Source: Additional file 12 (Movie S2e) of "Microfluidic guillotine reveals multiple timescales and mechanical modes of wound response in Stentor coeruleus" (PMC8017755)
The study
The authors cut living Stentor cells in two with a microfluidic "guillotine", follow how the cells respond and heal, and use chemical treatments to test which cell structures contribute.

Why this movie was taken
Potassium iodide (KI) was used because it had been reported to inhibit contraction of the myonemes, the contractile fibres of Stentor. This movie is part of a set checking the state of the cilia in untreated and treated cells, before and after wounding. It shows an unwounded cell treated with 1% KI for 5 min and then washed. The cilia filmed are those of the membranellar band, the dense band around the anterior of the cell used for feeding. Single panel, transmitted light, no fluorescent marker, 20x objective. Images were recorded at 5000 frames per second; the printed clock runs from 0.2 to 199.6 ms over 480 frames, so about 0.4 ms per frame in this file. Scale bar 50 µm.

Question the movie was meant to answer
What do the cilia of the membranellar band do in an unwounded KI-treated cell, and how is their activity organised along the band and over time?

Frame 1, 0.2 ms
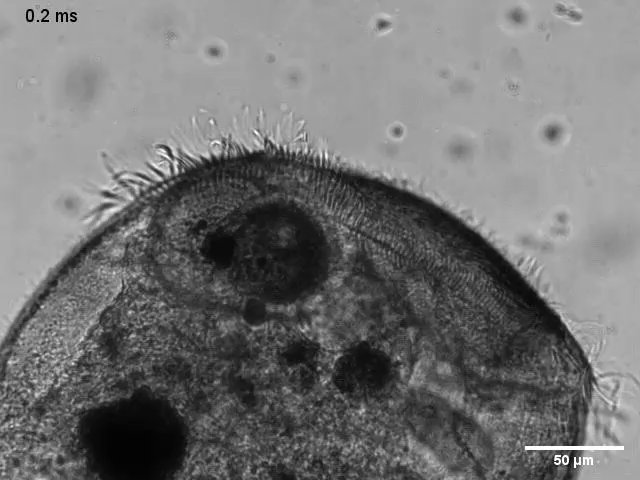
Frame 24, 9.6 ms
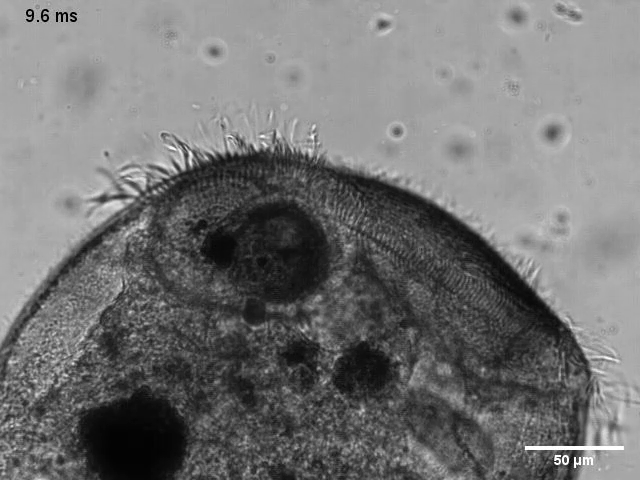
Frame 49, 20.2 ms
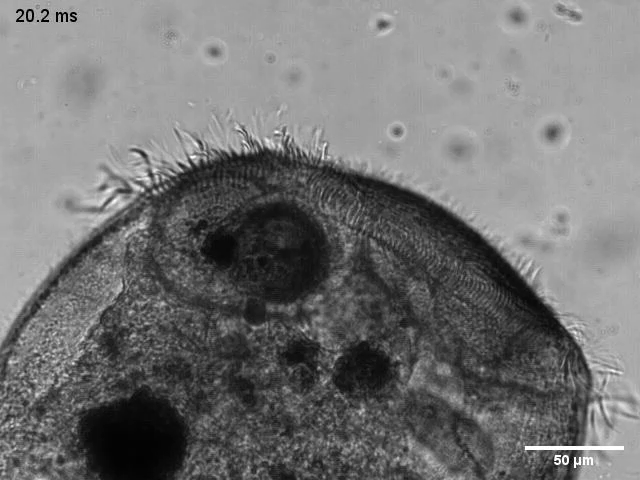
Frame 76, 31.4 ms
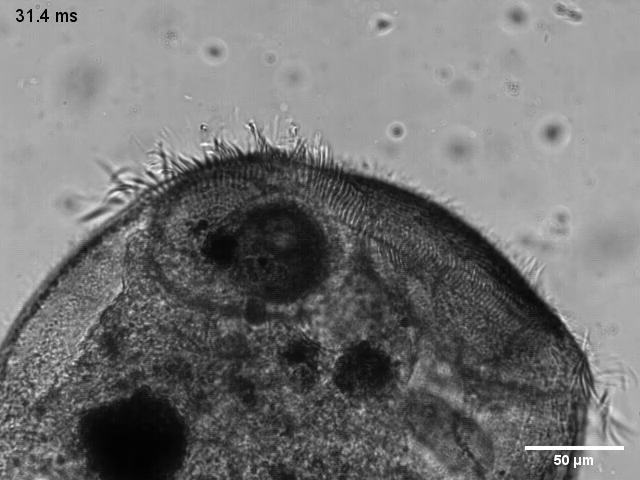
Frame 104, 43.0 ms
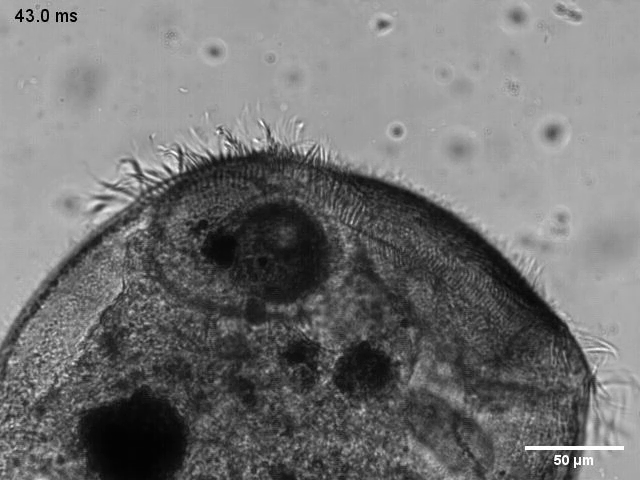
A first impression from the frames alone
Two beat rates in one cell: far-shoulder cilia repeat about 7% faster than the apical band. Seen: loops and trailing curves at the far shoulder recur about every 36-37 ms, while apical crest patterns recur about every 38-39 ms (for example 125.6 with 165.2 ms, and 160.2 with 199.6 ms). Inference: the two sets of cilia are not frequency-locked. If both belong to one membranellar band, coupling must fail somewhere between them and a phase defect must form there. If they are different ciliary sets, the cell runs separate oscillators side by side. At this difference they would slip by a full cycle in roughly 0.5-0.8 s, longer than the record, so the slip itself is not seen. The background treats the band as one unit and does not predict this.

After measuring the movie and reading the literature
Two beat rates along one cell's feeding cilia
In one potassium-iodide-treated Stentor cell, cilia at the far shoulder beat about 7% faster than the feeding cilia over the top of the cell during the fifth of a second filmed, but whether this lasts, and why, is untested.

The feeding band of Stentor is a chain of compound cilia that beat in turn, so that waves travel along it. Earlier work describes a single wave and a single frequency around the finished band. The first reader proposed that in this KI-treated unwounded cell the far-shoulder cilia repeat about 7% faster than the fringe over the apex.

Three tests that the wider claim needs could not be run: a longer record, a second unwounded KI cell, and a still untreated cell with both stretches in focus. What follows is 1 cell and about five beats.

Within that limit the pixels agree. Using the printed clock, over lags of one to four beats the apical fringe returns every 38.5-39.4 ms and the mid and low shoulder every 35.7-37.0 ms. In small windows the values are 38.9 ± 0.3 ms (36 windows) and 35.9 ± 0.2 ms (11 windows), without overlap. Both halves of the movie give the same ordering. The shoulder gains 0.2-0.3 cycle on the apex over 160 ms, whereas apical windows stay within 0.04 cycle of each other. The cell is nearly still, and both regions share the same frames.

Some measurements are less clean. Single-beat lags of the two regions overlap, the upper shoulder is irregular and was left out of the window comparison, and the lowest shoulder sector gave 37-38 ms in a coarser test.

What the difference means is less certain. The striated base of the band can be followed across the cell face almost to the shoulder cilia, which favours one band. Motion along it changes from about 41 ms to 36 ms near the shoulder, but the mid-face signal may be the cortex being shaken. No phase defect is visible. Transient drift between regions locked in the long run is not excluded; a full slip would take about half a second.

The three other movies opened do not settle it. The unwounded control fringe varies by up to about 6% along the rim, but that cell moves and its far side is out of focus. The wounded control moves too, and the wounded KI cell has no two comparable stretches. KI is neither implicated nor cleared.

The source paper gives group mean rates and a slight loss of coordination in KI cells, citing this movie; Fig. 4 does not plot two rates. Volvox shows a similar spread, with phase defects seen. Sleigh's Stentor papers could not be opened. I judge this a modest new case of a known kind, with lost coupling inferred rather than shown.

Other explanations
1. Transient phase drift between regions locked in the long run, about 28%. For: total slip is only about 0.3 cycle and the upper shoulder phase jumps. Against: both halves keep the same ordering, and apical windows slip at most 0.04 cycle. Only a longer recording decides.

2. Separate ciliary sets at the shoulder (other oral or body cilia), about 14%. For: a stretch of rim without long cilia separates them. Against: the shoulder cilia are long and emerge where the striated band reaches the rim.

3. Artefact of clock, compression, drift, Doppler or window choice, about 3%. Against: both regions share the same frames, the cell is nearly still, and several methods agree.

4. KI weakens coupling. Compatible with the main explanation but not tested. The unwounded control fringe ranges over 39.8-42.6 ms along the rim, up to about 6%, with most regional phase drift within 0.1 cycle but 0.09-0.18 cycle at one end and a brief -0.2 excursion next to debris. That cell moves, so some of this may be Doppler; equally, some real variation without KI is not excluded.

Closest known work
Nearest, opened: PMC7017328. Stentor coeruleus membranellar band at 1 kHz. Same organ and autocorrelation approach. It describes a single coordinated wave around the finished band and says 'the existence of a single MB frequency must require physical continuity across the entire MB'; during regeneration coordination is only local. What is left as new: an unwounded cell with a formed band, in which two stretches differ by about 7% over 0.2 s (1 cell).

PMC4528573 (passages opened): Volvox flagella show about 10% spread of beat frequency with position and recurring phase defects between phase-locked groups. Same kind of phenomenon and similar size; differs in being many cells, with defects actually seen.

PMC8017755 (source, opened): group mean rates and 'slight loss of coordination' only.

PMC9940908 (zebrafish cilia) and PMC6097603 (model cilia): search hits only, not opened.

Sleigh 1956 and 1957 on Stentor peristomial cilia, cited in PMC7017328: not available here; they may already describe rate differences along the row.

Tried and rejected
- Per-pixel frequency map: clear at the apex, sparse and noisy at the shoulder; replaced by recurrence over several lags.
- Rim between apex and shoulder: no stable period at x=340-530, so the boundary was not located at the rim.
- A broken wave crest in the unwounded control kymograph (-45 to -35 degrees, 110-160 ms) looked like a phase defect. Frames show debris drifting at the rim and crests passing; probably a tracing artefact.
- Period gradient in the wounded control (about 42-44 to 46-50 ms): not used, because that cell moves up to 15 px, which could Doppler-shift a roughly 1.1 mm/s wave by several per cent. If partly real it would mean rate differences without KI.
- Wounded KI cell: left tuft has a weak 27.5 Hz peak; right tuft has no comparable beat. Not a valid comparison.

